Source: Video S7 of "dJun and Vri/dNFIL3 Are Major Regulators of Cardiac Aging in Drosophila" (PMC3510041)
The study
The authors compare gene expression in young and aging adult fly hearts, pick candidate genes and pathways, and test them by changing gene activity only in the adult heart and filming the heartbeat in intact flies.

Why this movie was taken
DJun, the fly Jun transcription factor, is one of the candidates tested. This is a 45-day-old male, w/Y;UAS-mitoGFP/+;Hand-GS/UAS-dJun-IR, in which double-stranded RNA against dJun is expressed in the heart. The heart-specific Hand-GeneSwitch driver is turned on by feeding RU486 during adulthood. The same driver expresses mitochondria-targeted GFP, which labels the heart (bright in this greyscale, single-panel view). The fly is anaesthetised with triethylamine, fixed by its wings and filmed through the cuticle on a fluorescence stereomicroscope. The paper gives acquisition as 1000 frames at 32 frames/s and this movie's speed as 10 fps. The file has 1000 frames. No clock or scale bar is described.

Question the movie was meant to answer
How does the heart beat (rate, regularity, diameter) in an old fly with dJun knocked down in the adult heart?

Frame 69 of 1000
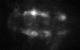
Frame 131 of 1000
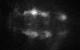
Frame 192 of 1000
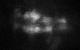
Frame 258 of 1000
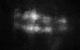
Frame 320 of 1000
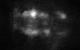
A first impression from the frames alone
Recurring spells without deep squeezes could act as a vernier showing a very steady beat. Seen: shallow or missed squeezes recur near frames 43, 80, 120, 184, 228, 287 and 328, roughly 37 to 64 file frames apart. Inference: if distinct images are evenly spaced about two file frames apart and the spells are drift between beat and sampling, each gap is half a cycle of slip. The beat would then differ from exactly two samples per beat by about 0.016 to 0.027 cycles per sample, and the mean rate between spells would vary by only about 2%. That would be notably steady for a 45-day-old heart and bears on the movie's question, without needing the true frame rate.

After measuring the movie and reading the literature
Vanishing squeezes are mostly a sampling effect
The spells in which this one old fly's heart seems to stop squeezing deeply come largely from looking at only every second frame of a fast heartbeat, and they do not follow the pattern that a very steady beat would leave.

The tests that matter most cannot be finished. The even frames are not decoded, the movie has no clock, and I could not fit phase beat by beat.

A fly heart tube paces itself, and ageing makes its intervals longer and less even. The first reader saw deep squeezes fade at seven places in this dJun-knockdown heart and proposed a very steady beat drifting past the camera.

The fading is real in the decoded frames and largely a sampling effect. Only odd file frames were decoded, all 500 different. At 32 frames/s that is about two looks per beat. In frames 323-335 the heart seems half-open, yet two intermediate shapes alternate in all seven looks: it is still beating. I examined this closely in one of seven spells. Thinning a slow heart's movie fivefold created shallow squeezes, 7-9 of 31-37 where there were 0 of 50. Alternation also appears in two of five other movies, the faster ones.

The steady-beat reading fails its own test, though less completely than I first wrote. Squeezes should move between odd and even looks at each spell. They do at two of seven, or three to four of seven with a looser rule; random places give about 2.3 of seven. Across the movie there are 51 swaps with spacing CV 0.92. No simulation with up to 5% independent jitter per beat matched; 20-25% did best overall and 10-20% in the first 374 frames. However, that is beat-to-beat jitter. The reader's 2% referred to mean rate, and early windows vary by 2.9-5.0%, so a mean rate steady to a few per cent early on is not excluded.

Some results went against my own reading. A near-fully dilated look marks 6 of 9 early swaps but also 21 of 50 other gaps, so long diastoles are only a weak explanation. Steady beats with random pauses matched in 4 of 3,600 runs. Slow rate drift of 10-15% fits as an alternative to independent jitter, and stationary jitter does not explain why 9 swaps start before frame 374 and 42 after. The cause of the irregularity is therefore untested.

The paper already reports rhythm at full rate: AI about 0.36 at 45 days, 37.6% below control, with mixed beats in its M-mode. Near-Nyquist beating is known. I judge this a decoding artefact over ordinary, already measured irregularity, in one fly.

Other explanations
1. Very steady beat with vernier drift (first reader), 0.07. For: spells are partly sampling effects; 2 of 7 swap; mean rate varies only 2.9-5.0% in early windows. Against: 5 of 7 do not swap, about the chance level; swap spacing CV 0.65 early and 0.92 overall; no 0, 2 or 5% per-beat jitter run matched.
2. Real weak or skipped contractions explain most spells, 0.09. For: some fully dilated stretches look real (69-73, 105-107, 229-231, 295-297). Against: alternation persists in 323-335; thinning alone makes shallow minima. Individual weak beats cannot be excluded in the other spells.
3. Irregular frame timing or dropped frames, 0.03. For: no clock. Against: no repeated frames; vrille OE has 20.04 frames per beat, 626 ms at 32 fps, near the roughly 565 ms mean in Fig 3E. One fly against a group mean does not verify even timing, and scattered drops would not show.
4. Focus or body movement, 0.01: deep squeezes return at the same place and diameter.

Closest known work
Nearest: PMC4448827 (Amidror 2015, passages opened): beating artefacts when a periodic signal is sampled just below the Nyquist limit. Same effect; mathematics for strictly periodic signals. Left as new: only that it occurs in this decoded heart movie, a technical instance and not biology.
PMC3510041 (source, opened): same hearts at 32 fps, regularity already scored.
PMC9178357 (passages opened): thinned cilia movies; twice the beat frequency found unreliable, 3-4 times advised.
PMC4087024 (passages opened): ageing fly hearts gain asystoles, ectopic beats and irregularity; no dJun, no sampling issue.
PMC3003684, PMC6447591, PMC10055502: search openings only, not used as evidence.

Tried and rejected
Steady cycle plus discrete pauses: 4 of 3,600 runs matched. Dilated sample as a marker of swaps: 6 of 9 swaps against 21 of 50 non-swap gaps, too weak. Full phase from PC1/PC3: ambiguous when dilated, so not fitted; the instantaneous-phase test is therefore not done. Smoothed alternation: 53 crossings, several flickers. Direct beat count: 197 minima, mean 5.07 frames, CV 0.43; not used as an AI because steady simulated beats thinned alike give 0.22-0.68. Exact-repeat search: none. Searches 19-22 and 28 found no report specific to undersampled fly hearts.

